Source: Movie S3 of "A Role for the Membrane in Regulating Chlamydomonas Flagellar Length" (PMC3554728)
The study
The author asks how membrane supply relates to the growth and maintenance of flagella in the green alga Chlamydomonas reinhardtii. One approach is to treat cells with Brefeldin A (BFA), a drug used to disrupt the Golgi and secretory pathway, and follow flagella on fixed and living cells.

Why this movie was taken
It belongs to a set of time-lapse recordings of individual living cells with no BFA or with 18, 36 or 54 µM BFA; this one is 36 µM. The cells are pf16 mutants, whose flagella are paralysed, chosen to minimise flagellar movement during recording. Cells are on a slide with medium and BFA in low-EEO agar, filmed by phase contrast under low light (40× or 63× lens). There is a single panel and no fluorescent marker; grey levels are optical contrast only. The caption states 1 min intervals for 120 min, but the file has 159 frames, so the exact time per frame is unsure. No clock is seen in the first and last frames; a short unlabelled line at upper right of the last frame may be a scale bar, length not given.

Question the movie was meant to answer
What, if anything, happens to the flagella of individual cells over time in 36 µM BFA, and in what way?

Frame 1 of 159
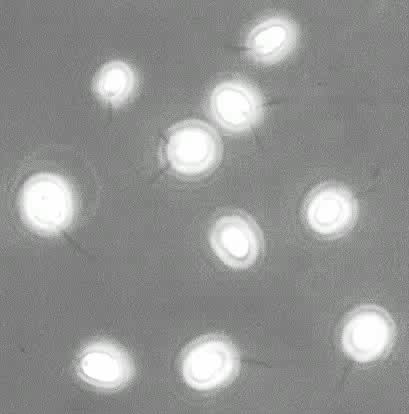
These are single Chlamydomonas cells, each normally bearing two flagella at its anterior end. Each flagellum is a microtubule axoneme sheathed in a specialised extension of the plasma membrane. From other work, flagella are never static: intraflagellar transport (IFT) carries tubulin and other parts to the tip, where the axoneme continually turns over, and length reflects the balance of assembly and disassembly. The membrane also loses material, for example by shedding vesicles, so it presumably needs replacement, with Golgi-derived vesicles a likely source. BFA blocks Arf activation and so disrupts Golgi traffic; the experiment asks whether existing flagella can hold their length without it. The pf16 mutation affects a central-pair protein, paralysing flagella that otherwise assemble, so a length change should not be confused with beating.

At the start, most cells are flagellated. Eight of the ten show at least one thin process, and two neighbouring cells each show a pair splayed from one end. The clearest extend more than half a cell diameter beyond the bright phase halo, which hides their bases. The two apparently bald cells may have flagella out of focus or under the halo. No drug response can be judged yet, since the time since BFA addition is not given.

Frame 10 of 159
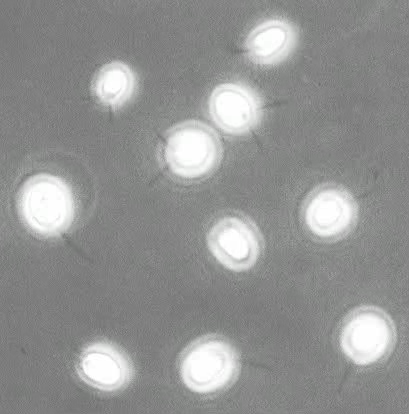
The cells are still holding their flagella at their starting length. All eight flagellated cells keep at least one process, the two neighbouring cells keep their splayed pairs, and the upper-left cell now shows a second, sideways flagellum beside its downward one. No measured tip has drawn nearer to its cell body; the small differences are within the uncertainty that focus and contrast leave at a faint tip. The large cell at the left edge, whose flagellum is among the longest, reaches at least as far as at the start. No flagellum has detached, so there is no sign of the abrupt shedding (deflagellation) that acute stresses such as acid shock cause in this alga.

Over nine frame intervals, probably under ten minutes, this suggests that tip assembly still balances disassembly. If BFA is already blocking Golgi traffic, membrane and proteins already in the flagella or in cell-body pools could be covering losses. Equally, the drug may not yet have acted fully, so stability here does not show that flagella are independent of Golgi supply.

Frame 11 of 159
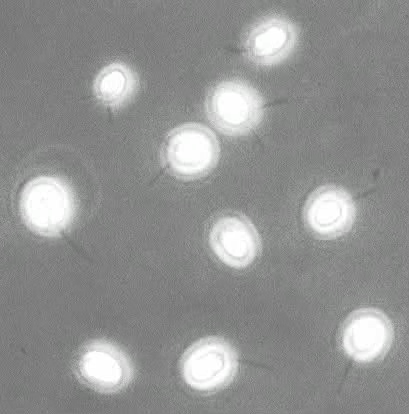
The cells hold their flagella at unchanged length across this single interval, so there is still no visible response to BFA. The left-edge cell's flagellum reaches as far as before, and those on the right-hand and lower-right cells stand out more clearly without evident growth.

In the neighbouring pair, one cell's upper flagellum is no longer visible and the other cell's lower flagellum has faded, while their partners remain distinct. The halos of the cells changed together in this step, so a focus shift is the likeliest cause. Known resorption is usually far too slow to remove most of a flagellum in about a minute, and stress-induced deflagellation normally sheds both flagella. Loss of a single flagellum cannot be excluded unless it reappears. The clearly resolved flagella still suggest a balance between tip assembly and disassembly, but say little yet about whether Golgi supply is needed.

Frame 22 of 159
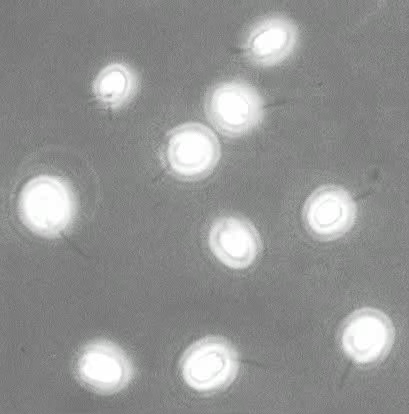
The cells have begun to lose flagellar length. After holding steady for about the first fifteen frames, tips on most flagellated cells start to draw toward the body. The lower-middle cell changes most, losing about a quarter to a third of the length that was visible beyond its halo, and the left-edge, right-hand, lower-right and upper-left cells and the lower cell of the neighbouring pair lose smaller amounts. The topmost cell has shortened hardly at all, so the response is uneven. No flagellum is seen detaching.

A gradual loss from the tip, with the base still in place, fits resorption, in which tip disassembly outpaces IFT-supplied assembly, rather than shedding at the base. In other work, resorption is gradual shortening from the tip, distinct from shedding of the whole flagellum (PMC7077844). The delay would suit a pool of membrane or protein that takes time to run down once Golgi supply is cut, but agar or light stress could also build up slowly and is not excluded by this movie alone.

In the pair, the upper cell's lower flagellum has faded to almost nothing and the lower cell's upper one is at most a nub. Both were lost from view at a focus change, so they may lie out of plane.

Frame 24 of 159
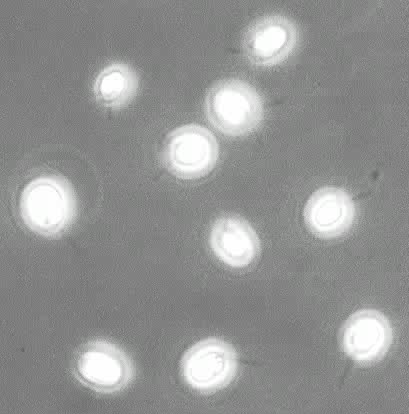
The cells have probably not changed flagellar length much over this short step, although several flagella are harder to see. The left-edge cell's long flagellum has dwindled to a faint trace, and the upper-left cell no longer shows its sideways one. The flagella of the lower-right and topmost cells reach about as far as before, which argues against a sudden loss across the population.

Resorption at its usual rate could not remove most of a flagellum in two intervals. Shedding could, but a severed flagellum held in agar should stay near its cell, and none is visible. Halos changed on nearly every cell after a blank frame, so a focus shift is the likelier explanation, and the left-edge cell needs to be checked again.

The slow shortening is neither reversed nor interrupted: where tips can still be placed, as on the lower-middle cell, they lie where the trend up to frame 22 would put them. Two intervals are too few to add a rate, and a link to BFA is still unproven.

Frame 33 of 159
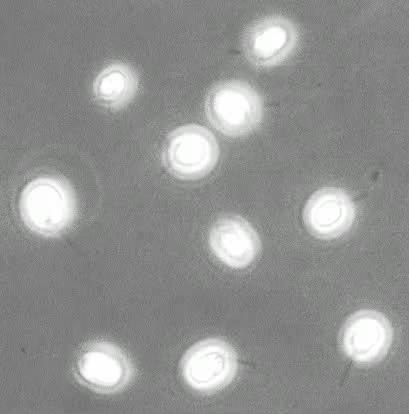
Most flagellated cells are now resorbing their flagella, with disassembly at the tip outpacing assembly. The lower-middle cell gives the best evidence: its flagellum is as dark as before or darker, yet only about half its original visible length remains, which defocus explains poorly. The right-hand cell's has also halved. The lower-right and topmost flagella have lost only about a fifth, so the cells differ in how fast they shorten rather than in whether they do. The visible flagella of both cells in the neighbouring pair reach less far, and the upper-left cell's downward one has dwindled into its halo.

The left-edge cell's flagellum is visible again, somewhat shorter than at the start, confirming that its fading at frame 24 was mainly optical.

The steady decrease over these nine intervals, with no severed flagella visible in the agar, favours resorption over deflagellation. BFA could be limiting the replacement of membrane or membrane proteins, with axoneme disassembly following, but that link is a guess: these frames show length alone, and mounting stress remains possible.

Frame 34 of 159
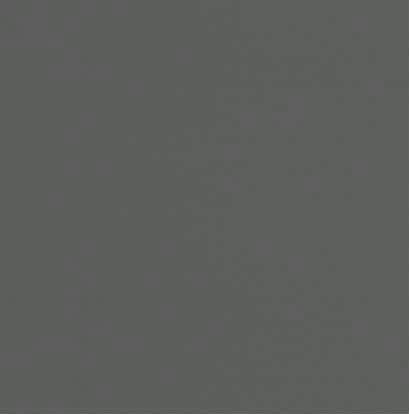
The cells' state cannot be read at this time point: the frame is blank, with neither cell bodies nor flagella visible. All ten cells vanishing together in one interval, without debris or even a phase halo, points to a missed exposure or a recording gap rather than lysis or flagellar loss. Any resorption under way at frame 33 has probably continued, since known rates would remove only a fraction of a micrometre in about a minute, but this frame neither supports nor weakens that reading.

The gap matters for what follows. After the earlier blank frame, flagella faded through an apparent focus shift and one later reappeared, so a flagellum missing from the next image should not be called resorbed or shed straight away. Tips that stay sharp yet lie progressively closer to the cell body would be better evidence that disassembly is outpacing assembly.

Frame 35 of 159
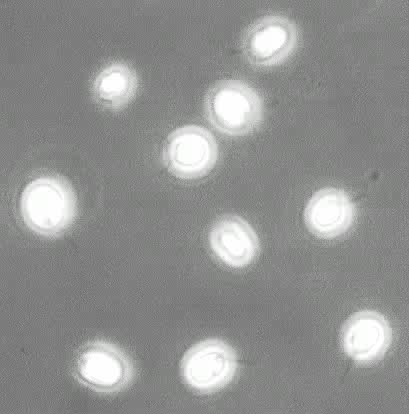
All ten cells are back with intact, bright bodies in the same places, so the blank frame was a recording gap and not lysis. Flagella persist on several of them: the lower-middle, lower-right, right-hand and topmost cells still extend thin processes beyond their halos. That rules out a population-wide deflagellation across the gap.

The left-edge cell shows only a faint trace of its outer flagellum, and the neighbouring pair little more than short marks at their margins. As after the earlier blank frame, the abrupt part of this fading is probably optical, since tip disassembly at known rates could not remove so much in two intervals. The dark body beyond the right-hand cell's process is compact and was already there at the start of the recording, so it is not a flagellum newly shed across this gap.

Slow resorption continues to fit, because the visible tips lie close to where the earlier trend would put them, but this step alone adds no firm support. The surviving processes show that 36 µM BFA has not caused complete loss by now, whatever it is doing to Golgi supply.

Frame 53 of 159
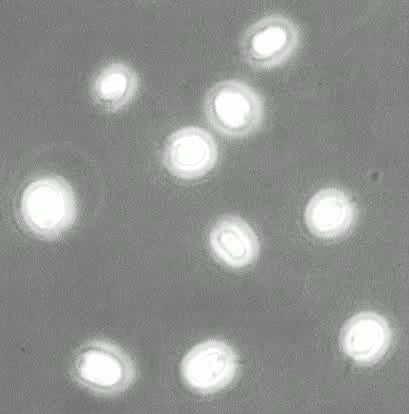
The cells are shortening their flagella progressively, the clearest sign so far that tip disassembly is outpacing assembly. The lower-right cell's process recedes steadily to a little under half its original visible length and still projects clearly. The right-hand cell's dwindles into its halo, the lower-middle one is reduced to a short stub, and the topmost one loses about half of what was visible and ends this interval as a faint trace, partly because its halo spreads over it in the last few frames.

The order, tip first with the base remaining, fits resorption; no severed flagella appear in the agar. If a cell with its halo spans roughly 10 to 14 µm, the lower-right flagellum lost 1 to 2 µm here, a little under 0.1 µm per frame, or per minute if frames are a minute apart. That is slow and steady, as expected of resorption and not of shedding.

The bodies stay intact, so this is not lysis. Reduced Golgi-derived membrane or membrane-protein supply could be tipping the balance, but that mechanism remains a guess from length alone. Stubs hidden by halos mean complete loss cannot be claimed.

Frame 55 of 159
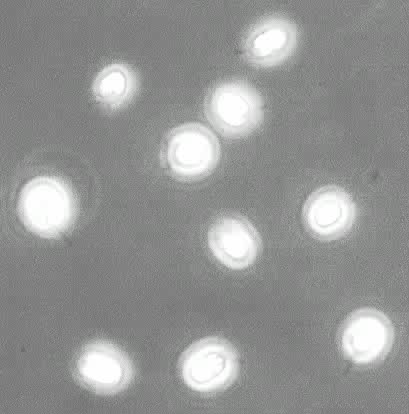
The cells still carry short flagella, so resorption is incomplete in at least some of them. The left-edge cell again shows a short process beyond its halo, the topmost cell has a dark trace at its margin, and the lower-right cell's remaining flagellum is still clear, at roughly 40% of its original visible length. Regrowth is unlikely to explain the reappearances within two intervals; halos changed on nearly every cell after another blank frame, so these remnants have probably come back into focus.

None of the visible remnants approaches its starting length, and the lower-right and topmost tips lie on the same slow decline as before, so the longer trend of tip disassembly outpacing assembly still stands. The left-edge process is now only about a third of its original visible length. Remaining bases argue against shedding in these cells. The lower-middle cell keeps only a short stub at its margin and the right-hand cell an uncertain trace, which could be a short stub or a flagellum out of plane.

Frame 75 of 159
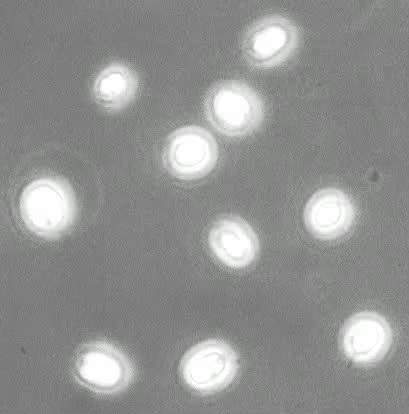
The cells have now withdrawn nearly all their visible flagella, so net disassembly has continued until little projects beyond the halos. The lower-right cell shows it best: its process shrinks smoothly through this interval to a small dark nub at the margin. The topmost cell's trace also shortens and pales but is still just detectable as a speck. The left-edge cell's short process persists for about two thirds of the interval, then fades into the halo. The small marks on the neighbouring pair disappear, and the lower-middle cell keeps at most a speck within its halo.

The lower-right tip recedes at nearly the same pace as in earlier frames, so disassembly has not slowed as the flagellum shortens. The halos changed again and focus may contribute to the left-edge fading, but small particles in the agar are as sharp as before or sharper, making defocus alone a poor explanation. No severed flagella appear.

The bodies remain intact, arguing against lysis. Golgi-derived supply falling behind turnover is a plausible cause, but not one this movie alone can establish. Halo-hidden stubs could remain, and there is no sign of regrowth.

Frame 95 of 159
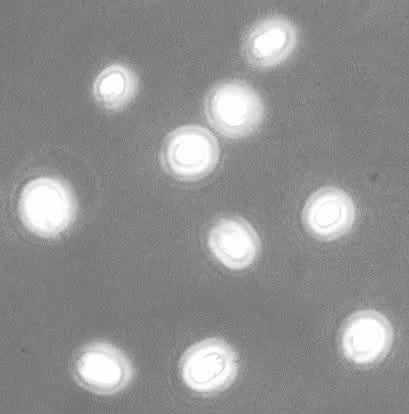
The last visible remnants of the flagella disappear over these twenty frames, so net disassembly was still under way at the start of this interval. The lower-right cell's nub shrinks along the same slow line as before and merges with the halo, the topmost cell's speck goes at about the same time, and the lower-middle cell's becomes hard to make out. The agar particles have softened and the halos have spread a little, so defocus may help the final disappearance and could hide short stubs.

No cell shows regrowth: no new process extends beyond any halo. In other work, Chlamydomonas cells that lose their flagella and stay unperturbed regrow them in about 1.5 hours (PMC11169674), fastest at first. Here the flagella had only just finished disappearing, so the absence of new ones says little yet about whether assembly is blocked.

All ten bodies stay in place, bright and unlysed, and none visibly divides, so neither death nor the flagellar resorption that normally precedes division is evident. A sustained shortage of Golgi-derived membrane or protein remains only a candidate cause.

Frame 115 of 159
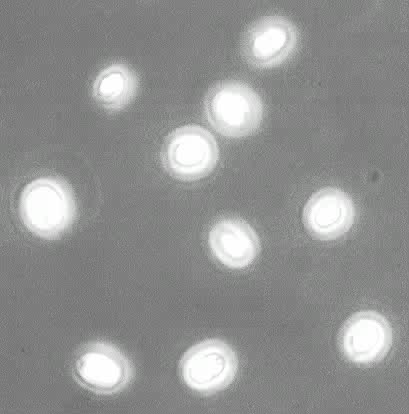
The cells remain without visible flagella, and none starts a new one: no process projects beyond any halo at any point in this interval. The last irregularity on the lower-middle cell's margin smooths away, which could be a final stub being resorbed, but it is too small to separate from focus changes.

The last remnants elsewhere went by about frame 95, so flagella have now been absent for roughly 15 to 20 minutes. In other work, regrowth after shedding begins quickly, but those cells are recovering from a brief shock, whereas these presumably remain in BFA. The lack of new processes is what a continuing block, or an active bias toward disassembly, would produce. Resorption normally returns axonemal proteins to the cell body, so a simple lack of tubulin is a less likely limit; membrane or membrane-protein delivery could be one, though that is a guess. Short stubs under the halos remain possible.

All ten bodies stay intact and undivided, so lysis or division still does not explain the loss.

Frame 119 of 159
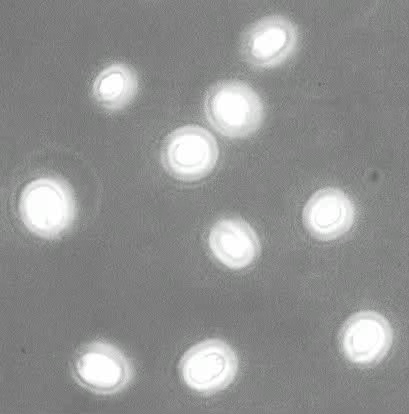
The cells did not visibly change over these four intervals: all ten remain without a process beyond their halos, and none begins to regrow one. The slight halo differences, including around the neighbouring pair, are no larger than frame-to-frame focus variation. So few minutes add little to the preceding stretch without regrowth, since even a normally growing flagellum would gain only about a micrometre and could stay hidden under the halo.

Continued absence is what a persisting drug effect would produce, but persisting mounting stress would look the same. Regrowth after washout would help separate a reversible block from lasting damage. The bodies are still intact and undivided, so the cells have not lysed, although phase contrast alone cannot show that their metabolism is normal.

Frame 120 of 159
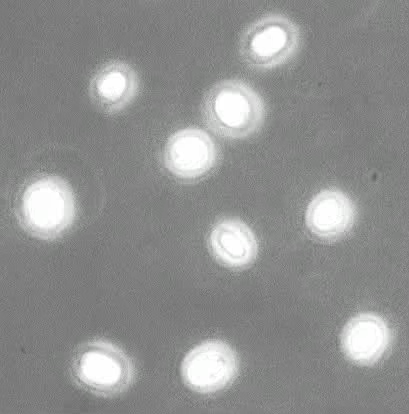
The cells did not visibly change their flagella over this single interval: none of the ten extends a process beyond its halo, and none has begun regrowing one. The halos and bright interiors altered on nearly every cell at once, including the neighbouring pair and the cell below them, which points to a small focus shift rather than swelling or internal reorganisation.

The shift adds little evidence. The earlier change that brought short remnants back into view moved the cells' appearance toward that of the opening frames, when flagella were sharpest, whereas this one moves it further away. The dark particle near the right-hand cell is crisper, so something in that plane is in focus and no flagellum appears there, but a compact particle can be seen where a thin flagellum would not. Very short stubs, or flagella in another plane, remain possible. The bodies stay intact. One interval cannot show whether missing Golgi supply or another stress is holding assembly down.

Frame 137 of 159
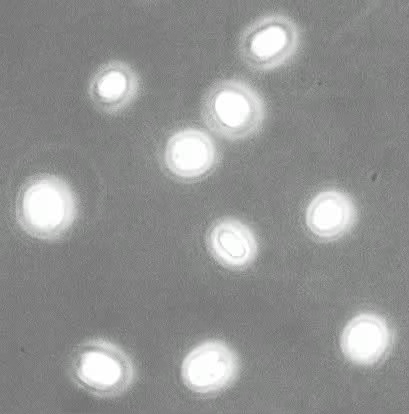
The cells have settled into a flagella-less state: none of the ten extends a process beyond its halo at any point in these seventeen intervals, and none starts regrowth. A dark particle beside the right-hand cell and a smaller one near the neighbouring pair stay distinct, so the view is not simply blurred, but a compact particle can stay visible where a thin flagellum would not. Flagella out of plane, or stubs under the halos, remain possible.

The last marginal remnants went by about frame 95, so flagella have been undetectable for probably 30 to 40 minutes. A brief stress at mounting, with normal conditions afterwards, would probably have allowed some regrowth by now, so a sustained cause is more likely. Continued BFA exposure fits, perhaps by starving the flagella of Golgi-derived membrane or membrane proteins, but worsening conditions under the agar, such as low oxygen, would also be sustained. The bodies stay bright, intact and undivided, so neither lysis nor division explains the lasting loss.

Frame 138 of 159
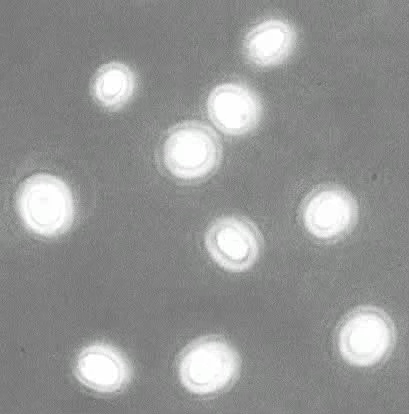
The cells still show no flagella in this interval, and the view of them improves. The halos of all ten change in one step, narrowing around some, such as the topmost and the upper cell of the neighbouring pair, and widening around others, including the right-hand and lower-right cells. That fits a focus shift on cells lying at slightly different depths better than swelling or shrinkage.

The new plane is close to that of the first ten frames: the halos resemble those seen then more than at any time since, and the dark spot inside the upper cell of the pair is visible again. At the start, this plane showed flagella on eight of the cells, including both members of each splayed pair. Now none is seen at any of those sites. This is good evidence that the missing flagella have been resorbed to very short stubs or completely, rather than lying out of focus. Stubs under the halos remain possible. The bodies remain intact and undivided. Whether BFA or another persisting stress keeps assembly down is still open.

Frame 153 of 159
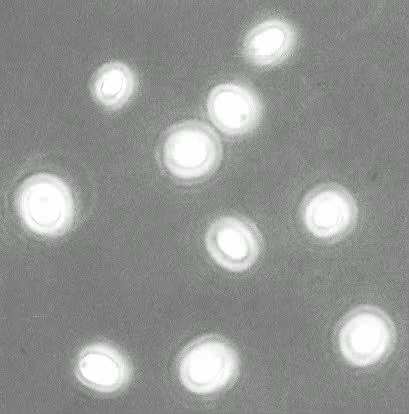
The cells remain without visible flagella through these fifteen intervals, and none of the ten starts one: no process crosses any halo. Focus stays close to that of the opening frames, when eight cells showed flagella, so their continued absence here is unlikely to be optical. The straight horizontal dashes that jump between positions, including one crossing the topmost cell's edge, are recording artefacts and not new or severed flagella.

The last marginal remnants went by about frame 95, so flagella have now been absent for roughly 45 to 60 minutes. If assembly had fully recovered early in that time, growth at rates known from other work should have carried some flagella past their halos. Net assembly has therefore probably stayed suppressed, as expected if continuing BFA starves flagella of Golgi-derived membrane or membrane proteins, although persisting mounting stress could look the same.

The bodies stay intact and undivided. A small dark spot sharpens inside the lower-left cell and another persists in the upper cell of the pair; the latter was already there in the opening frames, so it is a lasting structure seen again in focus. These could be vacuoles, eyespots or granules, and without a label they cannot be read as Golgi changes.

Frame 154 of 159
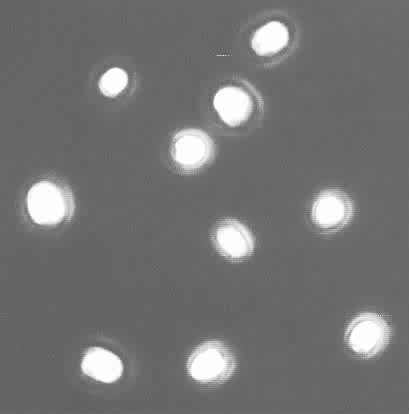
The cells probably did not change state in this interval. All ten look abruptly smaller, but the background darkens and the halos shrink or shift to one side in the same step, so an altered focus or illumination explains this better than shrinkage. Water loss under drying agar could shrink cells together, but it would not darken the medium or normally act so uniformly within about a minute. The gap that opens between the neighbouring pair is likewise mostly lost halo, not cells moving apart.

No flagellum emerges where the halos have drawn in. That would be useful evidence against hidden stubs, except that the particle beside the right-hand cell has also vanished, so fine structures are probably below detection and this frame adds little to the case for complete resorption. The dark spots inside the lower-left cell and the upper cell of the pair are lost too, probably to the same optical change. The bodies remain intact, with no sign of lysis or division.

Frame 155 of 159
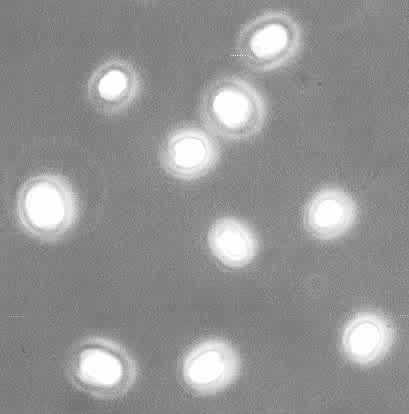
The cells did not visibly change state over this interval. Their apparent shrinkage at frame 154 reverses in one step as the halos widen, the gap between the neighbouring pair closes and the background brightens. Real water loss would be unlikely to reverse so quickly in every cell, so this supports the optical explanation.

All ten cells remain without a process beyond their halos, and none starts regrowth. A few fine specks in the agar are now detectable, so this view is more informative than the last. However, the plane now differs strongly from that of the opening frames, the particle beside the right-hand cell has not clearly returned, and the broad halos could hide short stubs. A tiny dark spot at the lower-right cell's margin lies away from where that cell's flagellum emerged and next to one of the jumping dashes, so it is not a remnant of that flagellum and is more likely debris or a recording artefact.

The lasting absence still fits suppressed net assembly, with loss of Golgi-derived supply one candidate cause. The bodies remain intact and undivided.

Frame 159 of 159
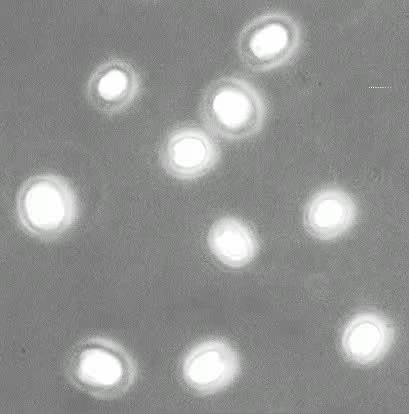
The cells end the recording without visible flagella and did not change over these last four intervals: none of the ten extends a process beyond its halo, and all stay intact and undivided. The tiny spot at the lower-right cell's margin has faded but not moved, as expected of debris or an image defect. The short line here is one of the dashes that jump between frames, not a scale bar, so rates in micrometres rest on an assumed cell size.

Across the movie, cells that began flagellated held their length for about fifteen frames, then shortened steadily from the tips, some about three times faster than others, until the last remnants went by about frame 95. No severed flagella were seen. That favours resorption, with tip disassembly outpacing assembly, over shedding, and no regrowth followed. BFA may cause this by cutting Golgi-derived membrane or membrane-protein supply, but length alone cannot show that; it needs a membrane or Golgi marker and comparison with undrugged cells. Stubs hidden by halos remain possible.

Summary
Each Chlamydomonas cell normally maintains two membrane-sheathed flagella. In other work, IFT delivers axonemal parts to tips that continually turn over, and vegetative cells constantly shed flagellar membrane vesicles (PMC4362204), so membrane and its proteins need replacing, probably partly through the Golgi. Eight of the ten cells began with visible flagella and kept them at starting length for about the first fifteen frames. Tips then drew in steadily. By frame 33 (about 25–33 min, at 0.75–1 min per frame; the companion recordings have one frame per minute) the lower-middle and right-hand cells had lost about half their visible length, and the lower-right and topmost about a fifth. By frame 53 (40–53 min) the lower-right flagellum was just under half, others were stubs, and by frame 75 (56–75 min) only marginal nubs remained. The last went by about frame 95 (70–95 min), and none returned up to frame 159 (about 120–158 min). Disassembly therefore outpaced assembly, and net growth did not visibly resume. Cell bodies stayed intact and undivided. Blank frames and focus shifts made single-step losses unreliable, so the longer trend carries the evidence.

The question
In 36 µM BFA, the flagellated cells lost all visible flagella gradually, at different rates, by resorption and not by shedding as far as can be seen. Clear tips recede almost linearly while the bases stay, and no severed flagellum appears in the agar. Defocus does not explain the end state: in frames 138–153 focus returns close to that of the first ten frames, and no flagellum is seen where eight cells had them. The companion recordings support a drug effect: flagella are still present late in the no-drug movie, with some apparent changes from focus, but shorten in 18 and 54 µM BFA. What this movie cannot show is that blocked Golgi supply is the route. BFA also causes ER stress in this alga (PMC3862487), and length alone does not separate the two; a Golgi or membrane marker would. Halos could still hide very short stubs.

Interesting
First, cells resorb at different speeds: from about frame 15, the lower-middle cell's tip recedes about three times faster than the topmost cell's. Cells may differ in membrane reserves, cell-cycle stage or drug uptake, and tilt of a flagellum out of plane would reduce its apparent rate. I am fairly sure of the difference in the image, less of its cause. Measuring both flagella in focus stacks, in synchronised cells, would test it.

Second, there is a delay and then a nearly constant rate. The plateau could be a membrane or protein reserve running down, or the time BFA takes to act; how long the cells had been in BFA before frame 1 is unknown. The lower-right flagellum keeps almost the same pace down to a nub, which suggests that tip disassembly did not depend strongly on length. Varying the time between drug addition and recording would separate reserve from drug lag.

Third, bald cells remain intact without visible regrowth for roughly 45–65 min. Assembly may stay blocked, or the cells may be declining. The absence is fairly certain, its cause is not; BFA washout with a viability stain would test reversibility.

